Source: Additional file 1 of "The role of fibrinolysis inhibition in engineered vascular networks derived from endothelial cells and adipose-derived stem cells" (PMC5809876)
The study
The authors embed human umbilical vein endothelial cells (HUVEC) together with human adipose-derived stem cells (ASC) in three-dimensional fibrin gels. They test how culture conditions, including aprotinin (a serine protease inhibitor used to block fibrin breakdown), thrombin concentration and medium, affect the endothelial cells.

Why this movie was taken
It is the live-cell imaging of the co-culture with aprotinin present. The HUVEC express GFP (green), which marks the endothelial cells; no label is described for the ASC, so they are not expected to be visible. Single panel, fluorescence images from a JuLi Smart cell imager, covering about the first week after embedding. The standard gel has 2.5 mg/ml fibrinogen, 0.2 U/ml thrombin, 500 cells of each type per µl and 100 KIU/ml aprotinin; the exact values for this movie are not stated. Frame interval and scale are not given, and no clock or scale bar is evident in the two frames seen.

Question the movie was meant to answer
What do the endothelial cells do in the aprotinin-treated gel over the week, and do their shape, position and arrangement change?

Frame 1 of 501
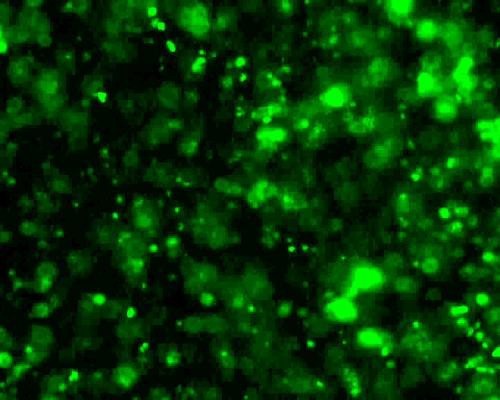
The endothelial cells have only recently been embedded and have not yet built anything: most GFP-expressing HUVEC are rounded, singly or in small clumps, with no continuous cords between them. They sit at many depths in the fibrin, so the soft, dim discs are probably cells out of focus. Brightness differs widely between cells, reflecting uneven GFP expression as well as depth and cell overlap. The smallest bright specks look too small for whole cells and may be blebs or fragments from cells damaged during handling, though the frame cannot settle this. A few bodies are slightly elongated or touching, which could be early spreading or simply clumping at seeding.

The unlabelled ASC should lie among them in the dark spaces. In other fibrin co-cultures, endothelial cells grip the fibrin through integrins, extend protrusions, and join through VE-cadherin into cords that may hollow into tubes, while stromal cells supply factors such as VEGF and HGF and can take up pericyte-like positions. Both cell types can activate plasminogen, and the resulting plasmin dissolves fibrin. Aprotinin inhibits plasmin, preserving the scaffold but possibly restricting the local digestion that invading cells need. The movie tests whether the HUVEC can still spread, migrate and connect in this protected gel.

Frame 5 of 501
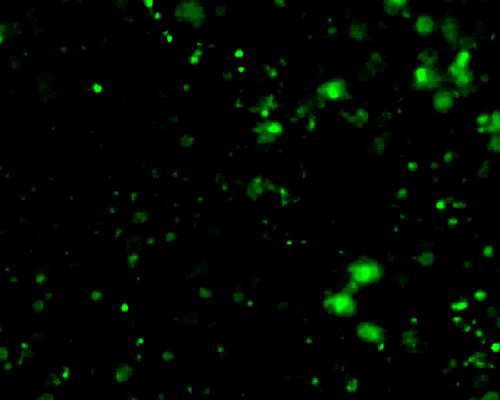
The endothelial cells are still in the early embedded state: the HUVEC remain rounded or clumped, and neighbours keep almost the same arrangement, with no new protrusions or cords. Many dim cells have dropped from view, but GFP loss or cell death is an unlikely cause, because the signal falls abruptly across the whole field on either side of a blank stretch, which points to a change in exposure or display. The soft discs fade most, supporting the idea that they are out-of-focus cells.

With less glare, some bright bodies resolve into lobed groups, probably several HUVEC touching since seeding. The narrow bridge between two large bodies was already present, so it is not a newly formed connection. Most cells shift slightly in the same direction, which fits the gel settling or stage drift better than independent migration. HUVEC probably still need to engage fibrin and reorganise their actin before elongating, so this interval says nothing yet about whether aprotinin restricts them.

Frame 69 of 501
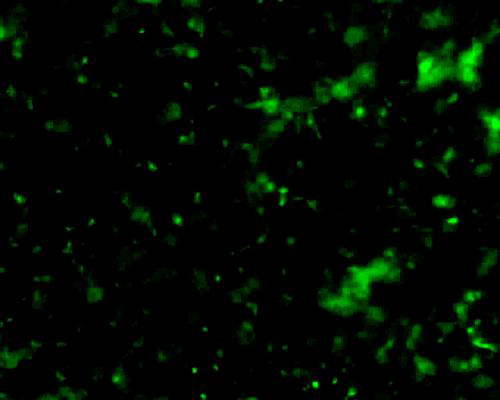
The endothelial cells have left the rounded state and begun assembling, first by clump joining clump and later by putting out processes. The two large bodies linked by a narrow bridge draw into one mass early on. The neighbouring body below then comes up against it, and the mass becomes lobed and irregular. Above, separate HUVEC groups link into a short, broken chain, with tapered protrusions reaching outward.

Many single cells also become angular or elongated, mainly in the later part of the interval. Some of these extensions are short-lived: one stretched cell is compact again by the end, and a process beneath the upper clump shortens, suggesting probing rather than stable cords.

Integrin grip on fibrin, actomyosin pulling and VE-cadherin contacts probably drive this, perhaps with traction from the unseen ASC; overlap in depth could mimic some contacts. Aprotinin therefore does not block early spreading or joining, though without an untreated gel here, slowing cannot be excluded.

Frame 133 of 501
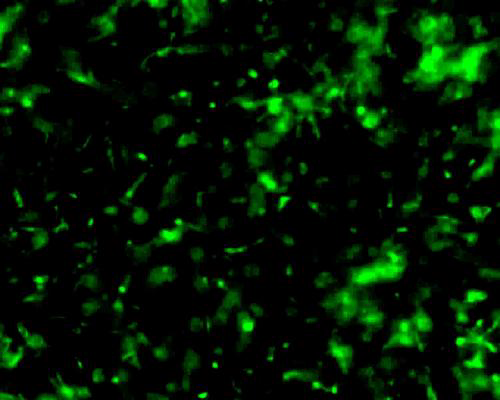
The endothelial cells are now organising into branched, multicellular groups, although the links are still being remodelled. The chain of HUVEC groups fills in first: by about frame 90 it forms a nearly continuous cord, with one arm reaching upward and another running down from the branch point, where short processes persist. It later becomes lumpier, so cells are probably still shifting within it.

The large mass sends a dim limb downward, then splits unevenly: its upper part condenses into a compact bar while the lower part fades and loosens. Actomyosin contraction could do this, though movement out of focus could mimic it. Nearby, two separate bodies bridge around frame 101 and become one angular clump, while a star-shaped group branches at the edge. Another bridge forms and is lost.

Many more single cells are elongated. The overall signal rises gradually, which could reflect GFP accumulation, spreading or division; I see no clear division. Aprotinin evidently permits branching, but no lumen is resolved.

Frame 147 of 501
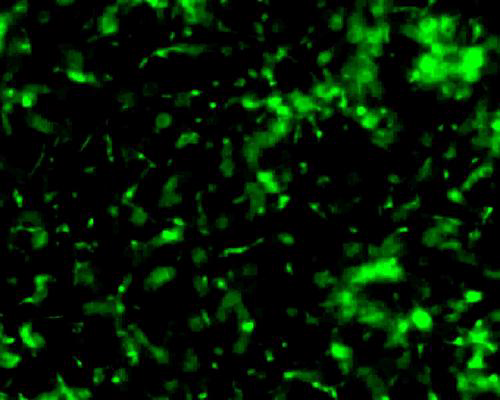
The endothelial cells keep connecting in places while individual members of a group change shape. Beside the large mass, the angular clump divides its behaviour: from about frame 140 one lobe rounds into a compact, bright body, while the rest dims and meets the loosened lower part of the mass. Together they form a curved, multicellular arc. The mass's earlier split now looks incomplete, since dim signal still joins its bar to the lower part.

The rounded lobe has probably contracted as adhesions let go, which would thicken it and concentrate its GFP; mitotic or dying-cell rounding is possible, but neither division nor fragmentation is visible. On the opposite side of the field, scattered HUVEC line up into a thin, branching string, and small cells above the main cord stretch into an upward arm.

Contact guidance along tensed fibrin could favour these links, though depth overlap may exaggerate them. Assembly therefore continues with aprotinin present, still without a resolved lumen.

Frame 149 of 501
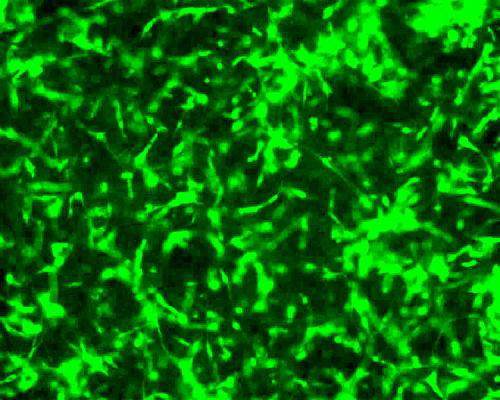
The endothelial network is more extensive than the dim, blurred view allowed: many HUVEC that looked like isolated round bodies are spindle-shaped or branched, with fine processes crossing the fibrin between groups. Below the main cord, a small angular cell now shows long, hair-thin extensions at both ends, one directed toward the large mass. These did not all grow in one frame, because the field is repositioned by about a tenth of its height, brightens several-fold and comes into sharper focus at the same step. The earlier impression of round cells and sparse links therefore partly reflected processes that were out of focus or below visibility.

Real remodelling cannot be read across this step. An oval cell body appears crescent-shaped, but a crescent seen out of focus would also look like a dim oval. The rounded lobe by the mass likewise looks angular again, which could mean temporary contraction or simply a sharper view. Unrecorded time may also have passed. Such thin processes probably let HUVEC probe and pull on the matrix. Protrusion clearly occurs with aprotinin present, but saturation hides any lumen.

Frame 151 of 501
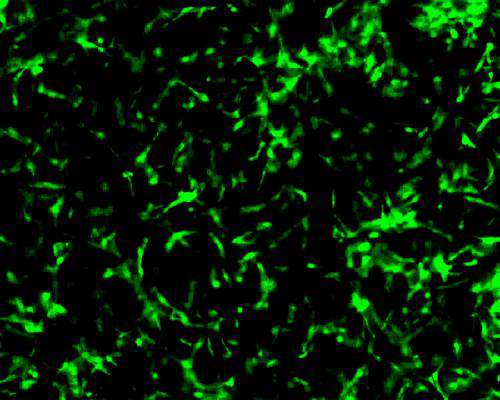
The endothelial cells keep the same loose, branching network, and the lower signal now lets their individual shapes be read. The thin processes of the small angular cell below the main cord mostly vanish within one frame, together with the haze across the whole field, so this is a return to dimmer imaging rather than mass retraction.

The sharper focus remains, so the main cord resolves into angular HUVEC touching through narrow bridges, and the bar of the large mass into a spiky cluster with arms reaching into the fibrin. The earlier "nearly continuous" cord was therefore probably overstated by glare and blur. The crescent-shaped cell bears distinct pointed arms, but it may have had them already when it looked oval and out of focus.

Small changes continue: between the cord and the mass, one compact cell appears to extend a short process, and a straight cell bends. Actin-driven protrusion is likely, though movement through focus could contribute. Chains of cells curve around dark spaces, but these look like open meshes rather than lumens, and unlabelled ASC could occupy them.

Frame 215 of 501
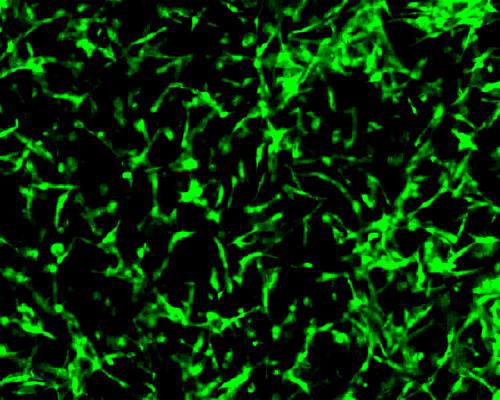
The endothelial cells are turning lumpy clusters into a connected, strand-like network. The large mass's compact bar opens into a branching hub: by about frame 183 its HUVEC have spread into arms, one running up and outward to join other elongated cells, and they have reconnected with the lower part around open meshes. The mass's earlier split was therefore a temporary rearrangement, not lasting separation. From the hub's other end, a process rises from about frame 160 and lengthens into a long curve reaching toward the main cord's side by about frame 190. Its base then pulls away from the hub around frames 194–198, leaving a separate curved cell whose thin tail points back to it. Below the hub, HUVEC align into near-parallel strands.

Elsewhere, spindle cells fringe the dense cluster at the edge, the main cord gains straight, thin strands, and the lower part of the curved string becomes a firmer bridge. Remodelling still runs both ways, since one elongated cell shortens into a star.

A cell leaving the hub would fit migration out of a seeding clump, with tension on fibrin probably aligning neighbours; unseen ASC may contribute. Gradual brightening may exaggerate the gain, but not these shape changes. Aprotinin does not prevent network growth; the meshes are not demonstrable lumens.

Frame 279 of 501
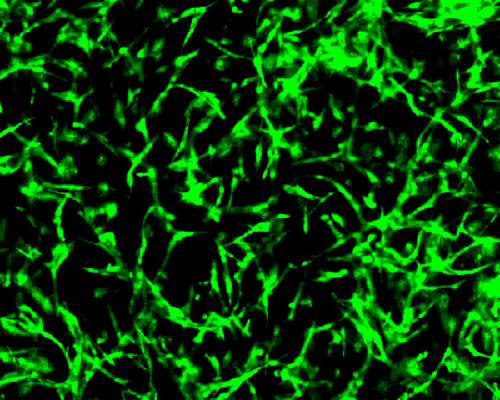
The endothelial cells are now joining separate branches into longer cords, mostly in the second half of this interval, while the hub keeps its basic layout. Left of the main cord, HUVEC link end to end by about frame 258 into a long, curved strand around a dark space. Above the hub, its upward arm gains an oblique bridge to the dense cluster at the near end of the main cord. The curved process that had pulled away from the hub reconnects with it, first by a thin thread around frames 246–254 and then by a thicker strand by frame 279. Below, near-parallel strands draw together into thicker bundles.

One cell under the hub shows the likely mechanism: its compact body becomes triangular and sends out a long process from about frame 247, then becomes more slender while keeping that process. Actin-driven probing followed by adhesion and traction along taut fibrin would fit. Brightening late in the interval may exaggerate cord thickness, but not the new routes. Aprotinin still permits extension at a time when the matrix seems to support tension; the enclosed spaces remain meshes, not proven lumens.

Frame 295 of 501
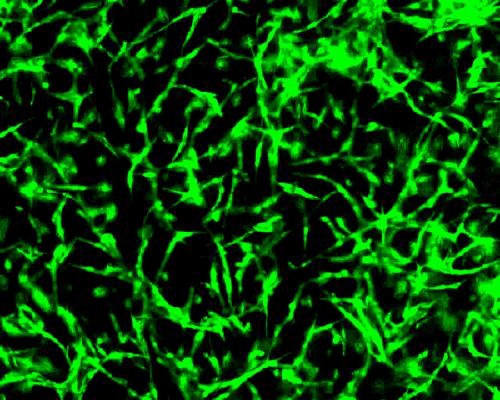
The endothelial cells keep most of their network but add and adjust contacts, chiefly around the hub. Below it, two separate elongated HUVEC extend toward each other and by about frame 287 form one curved strand that lasts. The fine process between the hub and a small outlying piece dims and looks interrupted over the same period, leaving a short, beaded remnant. The link may be thinning below detection or slipping out of focus rather than breaking, since a faint line still points from one part to the other.

The hub itself sharpens into a star: the rounded lobes beneath it rearrange, and a straight process now crosses the gap. Cells pulling from several directions would produce this, with actomyosin tension straightening the arms. The bundles below separate again into distinct strands, so their earlier thickening was not stable fusion. Farther up, the star-shaped group's descending arm reaches a neighbouring spindle cell.

Contacts that bear load probably survive through VE-cadherin and matrix adhesion. With aprotinin present, the network remains dynamic; no lumen is evident.

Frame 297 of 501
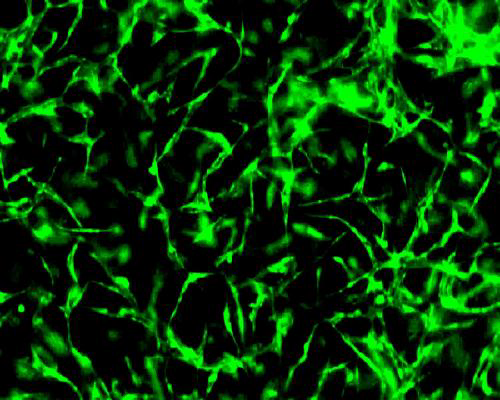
The endothelial cells keep the same branched network, now seen in a slightly different slice of the fibrin. The hub, the star-shaped group and the main cells hold their relative positions while the whole field jumps together, by about a tenth of its height, in one frame, so this is a repositioned, refocused gel (perhaps after handling), not collective migration. Focus is sharpest at the jump and already softer by frame 297.

The new focus shows that the links lie at several depths. The hub's upward arm thins into narrow, beaded strands, while the straight strand joining it to the dense cluster blurs and a second, finer route beside it sharpens. A HUVEC between them sends a hair-thin process up toward the cluster. The fine process below the hub that had looked interrupted is continuous when the field first comes into focus, then dims again at its far end. It had therefore not broken; it lay partly outside the earlier plane. None of these can be taken as growth or loss within this interval. Earlier cord thickness was probably inflated by out-of-focus overlap.

The network survives with aprotinin present, which fits a still-intact fibrin scaffold; no lumen is resolved.

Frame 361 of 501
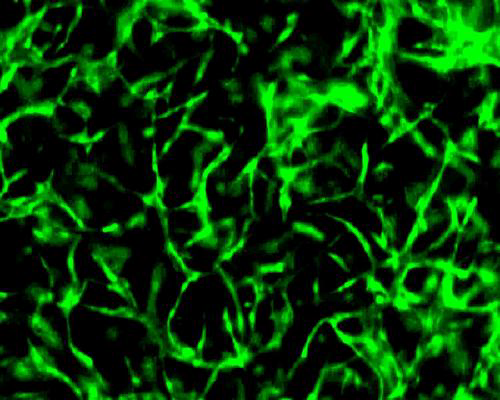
The endothelial cells are consolidating some routes into smoother cords while giving up others. The hub's upward arm appears as one straight cord by about frame 329 and keeps that course. How far its beaded, parallel strands really drew together is uncertain, because focus softens markedly over the interval and blur alone would merge strands this close. The arm's loss of side knobs and its straighter edge are better evidence of real smoothing. Left of the main cord, stacked HUVEC join into a continuous vertical cord, and strands below it meet at the top of a large loop, closing it through a thin contact.

Meanwhile, the long curved strand beside this region loses its upper stretch, and the HUVEC that sent a hair-thin process to the dense cluster loses that link between about frames 340 and 350, leaving a smooth spindle. That loss is more convincing, since the spindle itself stays sharp.

Sustained actomyosin tension probably straightens cells and favours load-bearing contacts, with VE-cadherin holding neighbours together; unseen ASC could add traction. With aprotinin present, the network is maturing by selection as well as extension. The loop is a mesh around gel, not a demonstrated lumen.

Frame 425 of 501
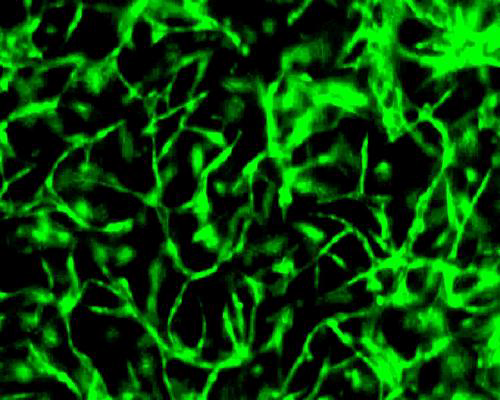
The endothelial cells are now branching from established strands while still releasing links that do not hold. Left of the hub, a curved HUVEC strand sprouts a side process from about frame 368; by frame 384 it is a long, lasting branch reaching down and away from the hub. To the hub's other side, one arm of a V-shaped group lengthens into a straight process, and the star-shaped group's descending arm thickens into a continuous curved cord leading to the hub. Late on, HUVEC also form a long arch near the opposite edge.

Other contacts are brief. The spindle that had lost its hair-thin link extends a tapered tip to the dense cluster again from about frame 385, bridges the gap most strongly near frame 401, and has let go by about frame 417. The large loop opens soon after the interval begins: its right side parts from the top between about frames 364 and 372, leaving finger-like processes below and, by about frame 396, a smooth U-shaped bridge above. Its closure was therefore temporary.

Actin-driven sprouting followed by tension along anchored strands would explain both outcomes, with shifts in depth possibly contributing. Branching thus continues in the aprotinin-treated gel, perhaps using surface or membrane proteases aprotinin does not fully block; no lumen is resolved.

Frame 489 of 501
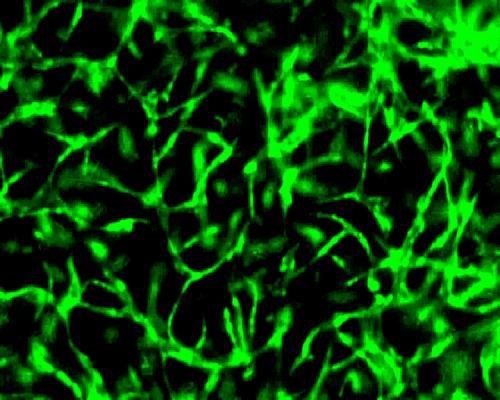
The endothelial cells are mostly rewiring an established network, with main cords persisting while neighbouring HUVEC make and break side links. The smooth spindle whose tip had again let go of the dense cluster lengthens toward it once more from about frame 435; the thread strengthens from about frame 460, and by frame 489 a straight, thin strand spans the gap. This is a repeat of its earlier contacts along the same path, now brighter. Beside it, the blunt tip of the cluster broadens its thin contact with the star-shaped group by about frame 446, then turns oblique and sends out pointed processes.

Near the hub, the V-shaped group shortens and thickens one arm while an oblique strand grows clearer between it and the hub. The long arch near the opposite edge opens by about frame 478, leaving a tapered cell.

Tension probably keeps anchored strands while actin-driven tips search for new partners; depth overlap could mimic some contacts. The U-shaped bridge and main cords hold, consistent with fibrin that still bears load with aprotinin present. No lumen is resolved.

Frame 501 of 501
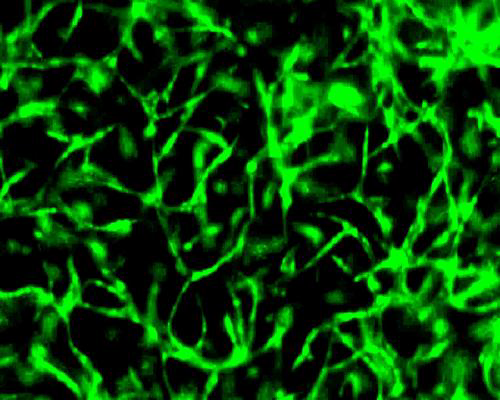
The endothelial cells end the movie with the main network intact, while thin tips keep searching around it. The straight strand spanning the gap to the dense cluster is strongest near frame 493, then withdraws or fades at its upper end by frame 501, so this contact too was temporary. As it goes, an oblique process from the cluster's tip reaches down to the spindle's side and appears to touch it, so one link may be exchanged for another. Meanwhile, a slender process inside the opened loop lengthens upward, away from the basal cord, and the V-shaped group's oblique arm extends as its upper arm thins and becomes beaded. Left of these, a spindle HUVEC shortens one tip and extends the opposite one, suggesting a switch in polarity. Small depth changes could contribute.

Actin-driven extension and weak tip adhesion probably explain this turnover, while tension and cell contacts hold the cords. Across the movie, rounded HUVEC became a branched, persistent network with aprotinin present, consistent with preserved fibrin. Without an untreated gel, aprotinin's contribution remains unproven, as do that of the unseen ASC and any lumen formation.

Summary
Endothelial cells begin as rounded HUVEC and clumps (frames 1–5), then spread, join and branch through the fibrin. By frame 69 clumps merge and some cells elongate; by frame 133 branched groups form. Between frames 147 and 215 the population becomes mostly spindle-shaped and linked, although refocusing at frame 149 reveals shapes that were blurred before and so exaggerates the suddenness. By frame 279 separate branches join into longer cords. By frame 361 some strands look smoother, partly because focus softens after frame 296. From then to frame 501 the main cords largely hold while side branches extend, retract and reconnect.

Integrin adhesion, actin-driven protrusion, actomyosin traction and VE-cadherin contacts probably drive this assembly, with fibrin supplying a tension-bearing scaffold. Aprotinin should protect that scaffold from plasmin, and unlabelled ASC may add growth factors and traction, but none of these mechanisms is visible directly. If 501 frames span about a week at even intervals, each represents roughly 20 minutes; the interruptions make that uncertain.

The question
In the aprotinin-treated gel, HUVEC change from rounded to elongated and branched, and their arrangement changes from scattered cells and clumps to a persistent network. The movie answers this part clearly: compare frames 1, 151, 215, 296 and 501. The timing of elongation before frame 149 is less certain, because those frames are out of focus. Position is answered only partly. Cells and processes rearrange locally, but the field jumps by about a tenth of its height at frames 149 and 296, and depth overlap and lack of single-cell tracking prevent measurement of migration. The network lasts to frame 501, consistent with intact fibrin. The movie does not show that aprotinin causes this, because it includes no untreated gel, nor does it resolve lumens or ASC behaviour.

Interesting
First, main cords persist while weak links turn over: the large loop is closed at frame 361 and opens between about frames 364 and 372, but its basal cord and the U-shaped bridge above it hold to the end. Load may select contacts. I am moderately confident of the pattern, less of the cause; laser-cut cords or inhibit myosin II, with confocal imaging and labelled VE-cadherin.

Second, one spindle cell contacts the dense cluster repeatedly along the same path: its faint first link is lost by about frame 350, a second lasts from about frame 385 to 416, and a third grows from about frame 435, peaks near 493 and has mostly gone by 501. A fibrin track or unseen ASC could guide such probing. Confidence in the repetition is moderate, since the spindle stays sharp; confidence in the cause is low. Label fibrin and ASC and track in three dimensions.

Third, the hub develops around the large clumps seen at frame 1, and between about frames 160 and 198 one curved cell extends out of it and detaches, later reconnecting. Seeding clumps may therefore set network layout and supply cells to it. Confidence is moderate for this hub, low as a rule, because the field shifts; compare dispersed cells with placed spheroids, tracking nuclei to separate spreading from division.

